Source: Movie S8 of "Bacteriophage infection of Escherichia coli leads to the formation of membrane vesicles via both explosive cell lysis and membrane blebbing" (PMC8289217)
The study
The authors add the lytic phages T4 or T7 to E. coli K-12 strain MG1655, and use live light microscopy and electron microscopy of lysates to ask whether infection is associated with the formation of membrane vesicles, and how.

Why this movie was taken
It follows the membranes of live E. coli MG1655 in a culture treated with T7 phage (m.o.i. 0.1 in the lysis assay); phage buffer alone was the control. Cells lie on LB nutrient medium solidified with gellan gum and containing the lipophilic membrane dye FM1-43FX (green). The phages themselves are not labelled. Single panel, live 3D structured illumination microscopy (3D-SIM). Scale bar 2 µm. 31 frames; the frame interval is not stated and no clock is printed.

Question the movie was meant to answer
What, if anything, happens to the membranes of these cells over time after T7 phage is added, and where on the cells?

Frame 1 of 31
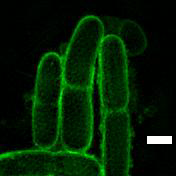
These are E. coli cells, each held in shape by a layered envelope: an inner membrane, a thin peptidoglycan wall that bears the turgor, and an outer membrane studded with LPS. From other work, T7 adsorbs to LPS, injects its DNA and replicates within tens of minutes. Holin then permeabilises the inner membrane, endolysin cuts the peptidoglycan, and spanins help disrupt the outer membrane. At m.o.i. 0.1 most cells should at first escape infection, and the phage is unlabelled, so infection can only be inferred from what the envelope does. FM1-43FX reports lipid bilayers, but here inner and outer membranes merge into one line.

Most cells look intact and probably turgid, with smooth, continuous membrane outlines, rounded poles and dark interiors. They have been growing: two cells carry membrane across a division site, with slight constriction in one, and the leftmost cell has a pair of membrane ingrowths facing each other at mid-cell, probably an early septum.

Beside the upper pole of the rightmost cell lies a faint, rounded membrane sac, perhaps the remnant of a cell that has already lysed, though an out-of-focus cell is possible. Membrane is already outside the cells elsewhere: small vesicles a short distance from the rightmost cell's septum, haze along its flank and between the two left-hand cells, and a faint arc beside the leftmost cell's ingrowth. No cell shows a breach that would mark lysis.

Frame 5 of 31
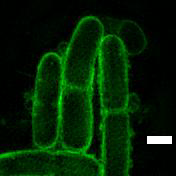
A rounded membrane vesicle now sits against the flank of the rightmost cell, just above its division site. Only haze was there at the start; a closed outline is clear by the next frame and then barely changes, so it appeared within one frame step. It is roughly half a cell width across.

It may be a bleb, with envelope bulging where peptidoglycan is being remodelled for division or locally weakened by endolysin. But the host cell's sidewall stays continuous beneath it and the cell keeps its shape, so no lysis is evident. A vesicle from an already lysed neighbour that drifted in or came into focus fits as well, and no connecting neck is resolved.

Membrane is also rounding up at two other places: a small filled ring between the two left-hand cells, and an arc on the leftmost cell's outer flank, beside the ingrowth that marks its probable early septum. Small knobs along the rightmost cell's flank are more distinct, either outer-membrane blebs or adhering debris. The faint sac beside the pole neither grows nor collapses, consistent with a resealed remnant. No cell has visibly burst.

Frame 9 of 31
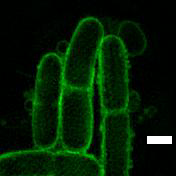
The cells keep their envelopes sealed while membrane vesicles become more evident on them. The vesicle wedged between the two left-hand cells, faint before, now has a clear, closed outline nearly half a cell width across. The arc on the leftmost cell's outer flank has closed into a ring, still beside that cell's early septal ingrowth, and more knobs stud the rightmost cell's flank toward the upper pole.

Both rings round up where there was already faint membrane, so they probably form or swell in place rather than arriving from elsewhere. The small vesicles a short distance from the rightmost cell, present since the start, dim and brighten without moving far and fit debris of earlier lysis. The knobs could be outer-membrane blebs, but no budding or release is resolved, and a slight focus change could sharpen several at once. The vesicle by the rightmost division site has become hazier without detaching or growing clearly.

No cell elongates or separates. The middle cell has instead become about 2 to 3% shorter, which may mean a slight loss of volume or a small tilt. None shows the wall failure expected of endolysin-driven lysis.

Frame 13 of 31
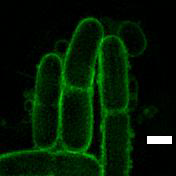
The vesicle beside the rightmost cell's division site has become two membrane compartments stacked along the flank. The rounded vesicle blurs, then within one frame step a narrow, elongated outline replaces it, about 2.6 µm long by the scale bar, more than twice the earlier length, and reaching toward the upper pole. A bright membrane partition now crosses it. The compartment above has a dark lumen; the one next to the septum, where the first vesicle sat, has a brighter interior and is smaller than that vesicle was.

A second vesicle has therefore probably formed or moved into the focal plane against the first and pressed on it. A single vesicle pinched or folded in the middle would look similar. Either way the membrane deforms easily, as expected of a bilayer without peptidoglycan.

The sidewall beneath stays straight and continuous, which favours vesicles lying on the cell over cytoplasm herniating through a wall breach, though it does not exclude outer-membrane blebs. The small vesicles farther out fade and then return without leaving, so they are probably moving through focus. The vesicle between the two left-hand cells has enlarged, the large sac persists, the septa show no clear progress, and no cell lyses.

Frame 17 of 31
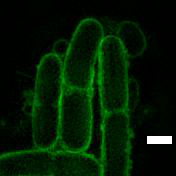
The cells hold their shape, but membrane is being redistributed at their division sites. In the rightmost cell, a compact FM1-43FX-rich patch builds at the end of the septum facing the middle cell and persists, while the rest of the septum stays thin. In the middle cell, membrane at the septal end toward the leftmost cell broadens into a small, ring-like cluster just inside the lower compartment. Inner membrane may be folding or forming internal vesicles where envelope synthesis is concentrated. Uneven septal closure or a tilted septum entering focus could look similar, and neither patch shows that the cell is infected.

Outside, the two stacked compartments on the rightmost cell's flank are losing the partition between them: it slides toward the septum, then fades, while the shared outer outline stays closed and bows slightly outward. Fusion of two vesicles would do this; the lower one slipping out of focus would too.

The vesicle between the two left-hand cells reaches about 1.2 µm across by the scale bar, having grown by swelling, fusion or a shift in focus. The ring on the leftmost cell's flank stays present and slides a short way along the wall. Sidewalls remain continuous, and no cell bursts or separates.

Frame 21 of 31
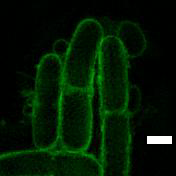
The vesicle beside the rightmost cell is now a single compartment. The partition has gone, its lumen is uniformly dark, and it shortens from about 2.5 to 2.2 µm by the scale bar while bowing outward, so its lower end rests beside the division site. A wall-less vesicle relaxing after fusion of two smaller ones would behave this way, though fusion itself is inferred. Its return to the septum makes attachment there worth considering, but no neck is resolved and the sidewall stays continuous, so adhesion fits equally well.

At the septa, the middle cell's ring-like cluster blurs into a broad wedge, and the rightmost cell's compact patch spreads and becomes less distinct. This gives no support for stable internal vesicles, but membrane is still concentrated at that septal end. The knob below the rightmost septum holds its shape, then lies flat at the latest step, by spreading, detaching or leaving focus.

The leftmost cell is adding vesicles at one site. Its flank ring persists, slightly larger, and a second, smaller ring becomes visible against the wall next to it, between the first ring and older membrane material, close to the early septal ingrowth. Repeated vesicle formation at a weak place in the envelope is the likeliest reading, with clustering of debris as the alternative. No cell lyses or separates.

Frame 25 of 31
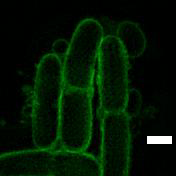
The rightmost cell is now forming a bleb at its division site, on the side facing the middle cell. Membrane at that septal end broadens, then opens into a small rounded outline with a slightly dimmer interior, which sits in the notch of the constriction and persists, with the bright septal end just inside it. The earlier patch at this place may have been its first stage. Septal peptidoglycan is remodelled by the cell's own hydrolases, and T7 endolysin, if present, could weaken it further. The outer membrane alone may be lifting off, or inner membrane may be pushing through a small gap; the two layers are not resolved.

The older vesicle at the opposite end of this septum stays beside it and grows more D-shaped, with its flat side on the flank, making a division-site origin more plausible, though no neck is resolved.

On the leftmost cell, the cluster of rings beside mid-cell stays in place while the septal ingrowths within the cell grow fainter relative to its sidewalls. That division site may be regressing, or tilting out of focus. The rightmost cell keeps its shape, so any breach is sealed or very limited, and no cell has lysed.

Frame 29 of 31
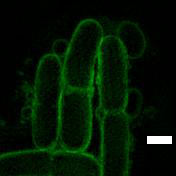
The rightmost cell keeps the bleb at its division site, which now looks like a distinct membrane compartment. Its outline sharpens within two to three frame steps into a small ring about a third of a cell wide, still lodged at the septal end, and then holds its size. A bleb that neither grows nor detaches suggests limited outflow, with membrane sealing over any weak spot in the septal wall; continuing herniation through a wall breach would be expected to enlarge it or end in lysis. At the opposite end of the septum, the older vesicle keeps its D-shaped outline and bulges slightly farther from the flank. Vesicles thus persist at both ends of one septum, strengthening the case for a division-site origin, although adhesion remains possible and no neck is resolved.

The leftmost cell now carries a row of three rings along its flank at mid-cell. The oldest is also the largest, nearly half a cell width across, and another small ring has opened on the far side of the second. Their order and size fit vesicles made one after another at one place and enlarging there.

Fuzzy membrane also gathers along the rightmost cell's lower outer flank, either as blebs or settling fragments. Sidewalls stay continuous and no cell lyses, so infection of these cells remains unproven.

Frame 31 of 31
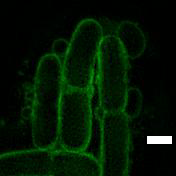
The membranes have reached a near-steady state, and no cell lyses before the movie ends. The rightmost cell keeps its division-site bleb at the same size and place, while the D-shaped vesicle still lies at the other end of that septum. Persistence without growth or release fits sealed membrane over an intact or barely weakened wall. The middle cell's septum stays thick and wedge-shaped, and the thickening at its end toward the rightmost cell has not become a resolved bleb. The row of three rings stays on the leftmost cell's flank, while the septal ingrowths inside that cell are now faint.

The cells have not grown. The middle cell ends about 4% shorter than it began, nearly all of it lost before the last third of the movie, and the leftmost about 2 to 3% shorter. Slight loss of volume or turgor could explain this, as could a small tilt; either way, envelope growth and division have stalled.

The fuzzy membrane on the rightmost cell's lower flank thins again, so it was probably loose material or a focus effect.

Overall, membrane vesicles accumulated on intact cells, mainly at division sites, with one bleb forming at a septum. This fits local wall weakening, possibly by T7 endolysin, but ordinary septal remodelling and debris from earlier lysis remain possible without the buffer control.

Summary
E. coli holds its turgor with peptidoglycan between two membranes. From other work, T7 ends infection with holin, endolysin and spanins, which breach the inner membrane, wall and outer membrane in turn. Membrane that loses wall support can bulge out and reseal. Here FM1-43FX shows continuous sidewalls in every cell from frame 1 to 31, and no cell lyses. A membrane sac by one pole and a few loose vesicles are there from the start.

By frames 2–9, vesicles round up beside the rightmost cell's septum, between the two left-hand cells and on the leftmost cell's flank. The one between the cells enlarges until about frame 17, then holds. The one by the septum becomes two stacked compartments at frames 12–14; their partition is lost by frame 18, and the single vesicle then bows out into a D. At the opposite end of that septum, membrane thickens by frame 17, opens into a bleb at frames 22–25 and is a distinct ring by frames 27–29. The leftmost cell's ring grows and is joined by a second near frame 20 and a third near frame 27. The middle septum thickens without a resolved bleb. The frame interval is unknown, so no rates can be given. On the printed scale bar the cells are about 2 µm wide, twice the usual width for E. coli, so sizes are safest read as fractions of a cell.

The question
Partly answered. Membrane vesicles and blebs accumulate on the outside of cells that stay intact, mainly beside division sites. The best evidence for blebbing is the rightmost septum (thickening in frame 17, a small compartment by frame 25, a clear ring at the end) and the leftmost cell's flank, where rings form in sequence and enlarge in place. Vesicles that grow where they first appear favour blebbing over drifting debris, but no neck is resolved, and debris and focus changes are not excluded for the others. The companion movie assigned by file order to T4 likewise shows domed vesicles on a cell with an unbroken sidewall. No explosive lysis or vesicle release is seen. The movie cannot show that T7 caused the blebs, because the phage is unlabelled and no buffer control is shown.

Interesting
1. Vesicles may favour division sites. They lie at both ends of the rightmost septum, and the leftmost cell's row of rings lies beside paired ingrowths, visible from frame 1, that suggest an early septum. Septal wall may be a weak point. Confidence is moderate for these two cells and low for the middle one. Test: map blebs against FtsZ and fluorescent D-amino acids, using endolysin-deficient T7 and buffer.

2. The cells neither elongate nor finish dividing on rich medium. The middle cell even shortens by about 4%, and the leftmost cell's ingrowths fade from about frame 19. In T7 infection Gp0.4 binds FtsZ and blocks its polymerisation and division (PMC13423816), and infection shuts down host transcription. The lack of growth is clear but its cause is not; a short movie, dye, light damage, water loss or tilt could contribute. Test: timed imaging with a T7 infection reporter, a Gp0.4 mutant and uninfected cells.

3. Vesicles remodel after they form. The two compartments by the rightmost septum become one, probably by fusion, and the vesicle between the left-hand cells widens by about a quarter between frames 9 and 17, by swelling, fusion or continued supply from a cell. Confidence is low to moderate, since focus could contribute. Test: full 3D stacks, separate inner- and outer-membrane markers, cytoplasmic GFP and photobleaching to detect continuity.

